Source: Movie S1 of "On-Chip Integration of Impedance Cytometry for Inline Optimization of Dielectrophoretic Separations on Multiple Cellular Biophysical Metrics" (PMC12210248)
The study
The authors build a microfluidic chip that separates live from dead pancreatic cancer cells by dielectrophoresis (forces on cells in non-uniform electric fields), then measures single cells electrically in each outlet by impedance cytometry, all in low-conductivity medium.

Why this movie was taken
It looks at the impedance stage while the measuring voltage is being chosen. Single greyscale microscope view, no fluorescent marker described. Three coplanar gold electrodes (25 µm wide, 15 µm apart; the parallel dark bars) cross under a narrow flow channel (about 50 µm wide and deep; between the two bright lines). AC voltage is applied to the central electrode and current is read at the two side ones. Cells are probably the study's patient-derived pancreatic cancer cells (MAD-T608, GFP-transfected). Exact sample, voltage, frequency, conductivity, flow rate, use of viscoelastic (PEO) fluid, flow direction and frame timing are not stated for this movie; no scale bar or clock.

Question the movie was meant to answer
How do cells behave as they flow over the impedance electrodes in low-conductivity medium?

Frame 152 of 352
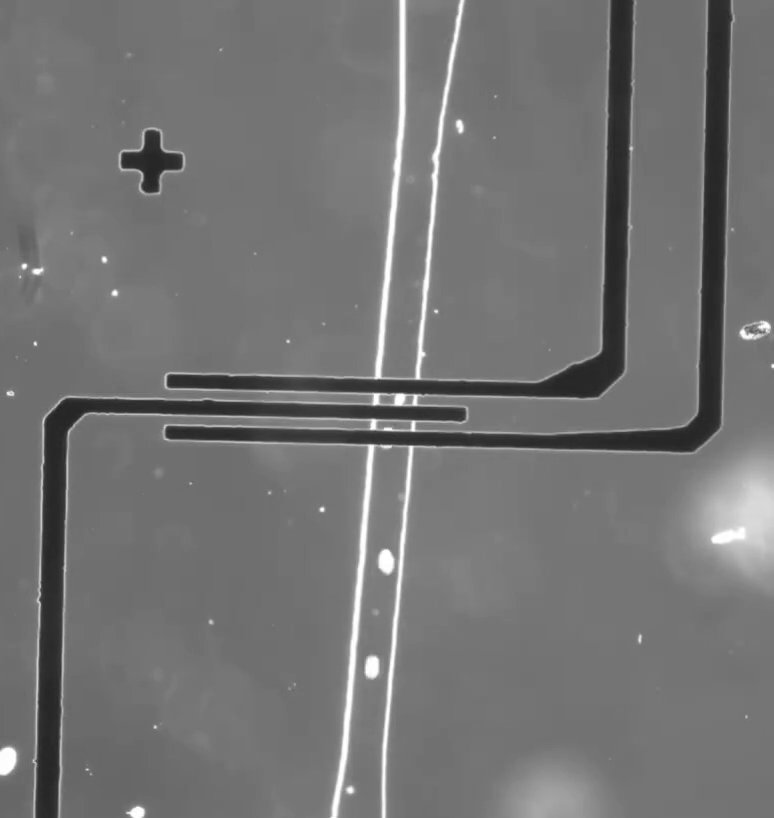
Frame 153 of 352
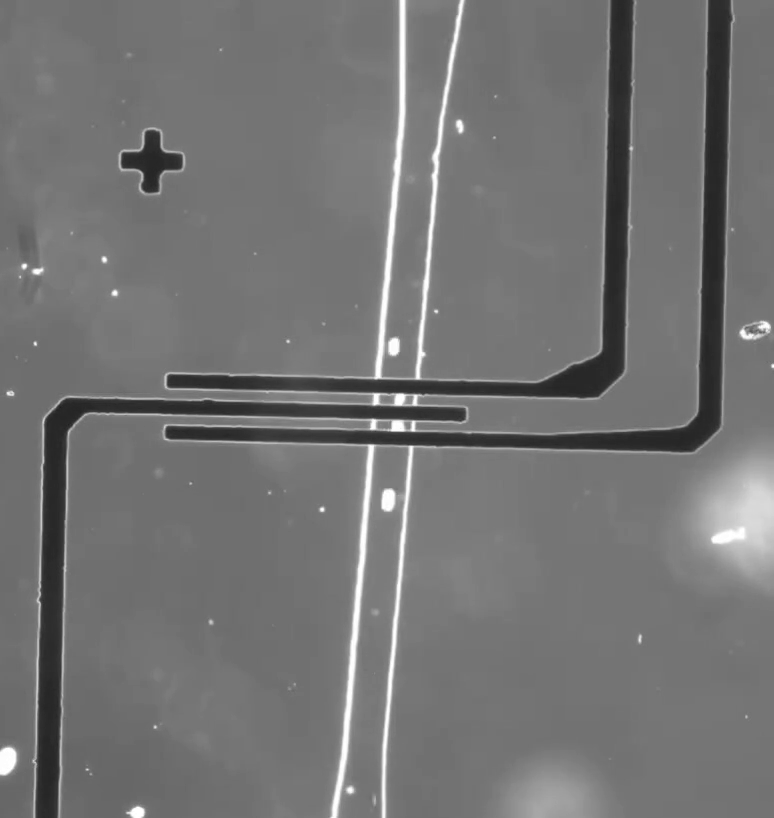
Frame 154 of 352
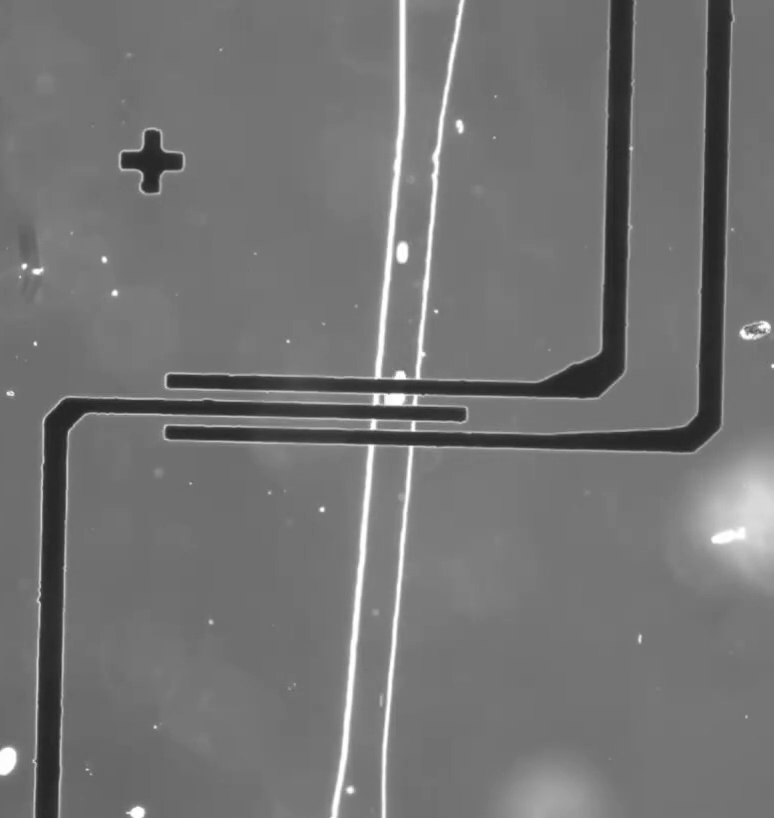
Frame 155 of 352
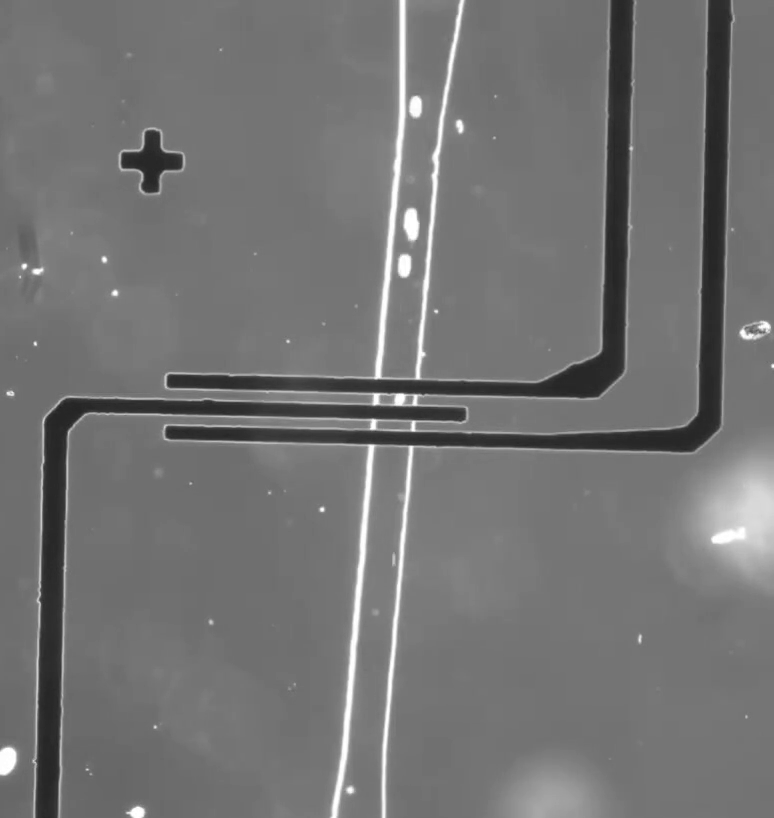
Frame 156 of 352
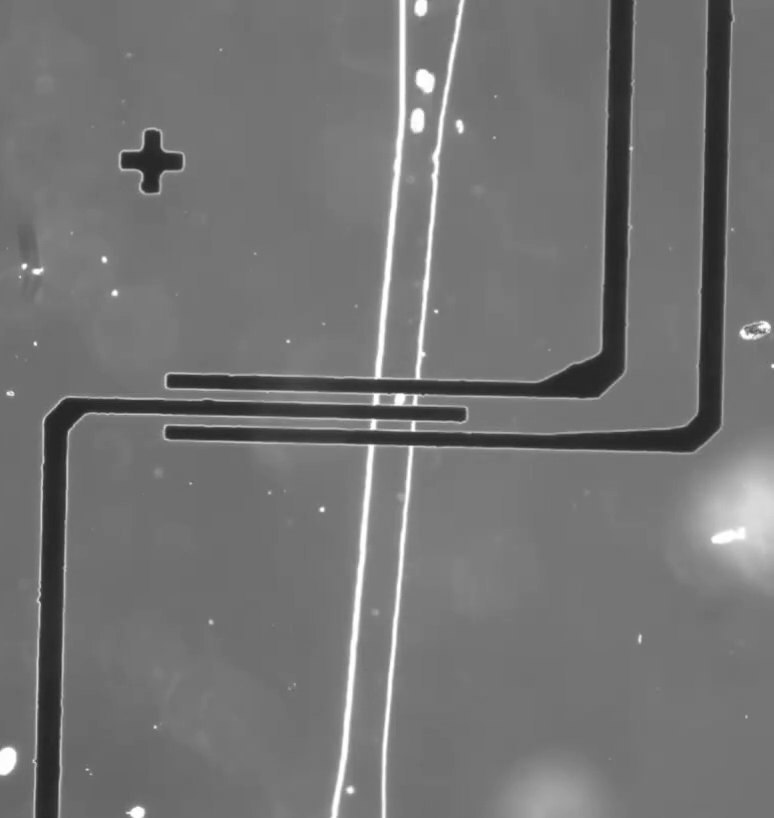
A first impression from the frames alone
Cells are captured by the measuring electrodes, only in the downstream gap. Seen: the burst leader stops in the upper gap at 152-153, and a later cell stops beside it at 169. Both are still there at 213, while other cells and thin particles keep moving. No cell stops in the upstream gap, though every cell crosses it first. Known: in low-conductivity medium an intact cell can be more polarizable than its surroundings, so positive dielectrophoresis draws it to electrode edges. Inference: the first gap may pull cells down and the second hold them once they are low and slow, so the nominally symmetric array acts asymmetrically under flow. A sticky patch is the main alternative, and there are only two captures.

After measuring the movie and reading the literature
Measuring electrodes trap passing cells, as authors reported
Two of about eight cells in this movie are caught between the central and downstream measuring electrodes; the paper already describes this as dielectrophoretic capture at the later electrodes and uses this movie to show it.

The decisive tests (flow reversal, voltage off, cell height) cannot be run on this movie, so the cause is untested here.

What is seen is clear. About eight bright cells arrive; two are held between the central and downstream electrodes, six pass, and none is held in the upstream gap. The first stays from frame 152 to about 257 and the second from 169 to 253, without drift or repeated frames. Two captures in the same gap could be chance (p=0.25).

Beyond the first reader's range, the second cell leaves at 254-255, at first slowly, then faster. The first creeps towards the downstream electrode; a bright body, probably the same cell, appears at its far edge and remains. Residues suggest some adhesion. The near-simultaneous releases may reflect a changed signal, but none is recorded.

Cells that pass also respond. Five of six slow while crossing, and four of five unambiguous ones remain slower afterwards; thin particles do not (median ratios 1.17 and 1.12; p=0.015 and 0.019). One cell did not slow while crossing, and another was not slower afterwards. Lasting slowing fits cells pulled towards the floor, where flow is slower, as shown in another coplanar device (PMC11674913).

Why the downstream gap? A simple model of field and drag holds low cells at the first gap, mid-depth cells at the second, and lets higher ones pass. This supports the reader's idea in principle. Against it, the model gives no capture at weaker force or in thick polymer fluid at the speeds tried, and Fig. 2A puts the force factor at the stated 50 kHz below its plateau. In many conditions it also predicts upstream captures. I put the two-step mechanism at about 45%, and dielectrophoretic capture as such at about 85%, largely on the authors' stated conditions.

The main finding is already in the source paper. The text describes capture by dielectrophoresis at 'the latter set' of acquisition electrodes and cites this movie; the supplement titles the movie so, and Fig. S2A points to a cell in the same gap. Figs 1 and S3 add schematics and simulations but no capture. What I did not find there is a reason for the location, the slowing or the release. The text and movie title also disagree on whether 50 kHz at 10 Vpp captures cells. The remaining idea is a small extension of known physics, resting on two cells in one movie.

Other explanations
1) Sticky or rough patch in the downstream gap, about 10-15% as sole cause. FOR: residues remain after release, the electrode edge has notches, a bright body later stays at the outer electrode edge, and Fig. S2A's cell is at a similar lateral place by eye. AGAINST: the two stops are 17 px apart; another cell visible in that gap at frame 154 passes on; cells that never stop are slowed. Adhesion may add to dielectrophoresis. 
2) Chance in which gap catches, about 40%: p=0.25 in this movie; 0.125 only if Fig. S2A is an independent third case. This concerns the location, not the capture. 
3) The first trapped cell obstructs or attracts the second: possible for cell 2, cannot explain cell 1. 
4) Display or timing artefact: no drift or duplicates. Uneven frame timing is possible; thin-particle controls and one same-interval pair address it for slowing. 
5) Cells slow because they are large or enter at another depth, without a field: cannot be excluded without a voltage-off recording, though comparison is with each cell's own upstream speed. 
6) Release from a voltage or frequency change: both cells begin to leave within about 16 frames (254-270), but voltage is not recorded.

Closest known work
PMC12210248 (source, opened): same movie and finding, including capture at the later electrodes; no reason for the location in the passages read. 
PMC11674913 (opened, passages): nearest other paper; cells crossing a coplanar array fall and slow under positive dielectrophoresis, with a height-velocity model. Same as the slowing here; differs in purpose, and selective capture in a second gap was not in the passages read. 
PMC6700080 (opened, passages): trap and release in flow by negative dielectrophoresis, different geometry. 
PMC11679556 (not opened; abstract start): coplanar electrodes change particle velocity. 
Left as new: only the suggested reason for the second-gap location, unproven.

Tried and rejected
Drift and duplicates as cause of the holds. Raw step size alone as evidence for slowing, since frame timing is unknown; thin particles used as controls. Burst track starting at 151 was dropped from the downstream-speed comparison, because its identity over the array is ambiguous; with it p=0.008, without it p=0.019. Model at 8 mPa s and at low force: no capture, against a quantitative match. Upstream captures: none found.

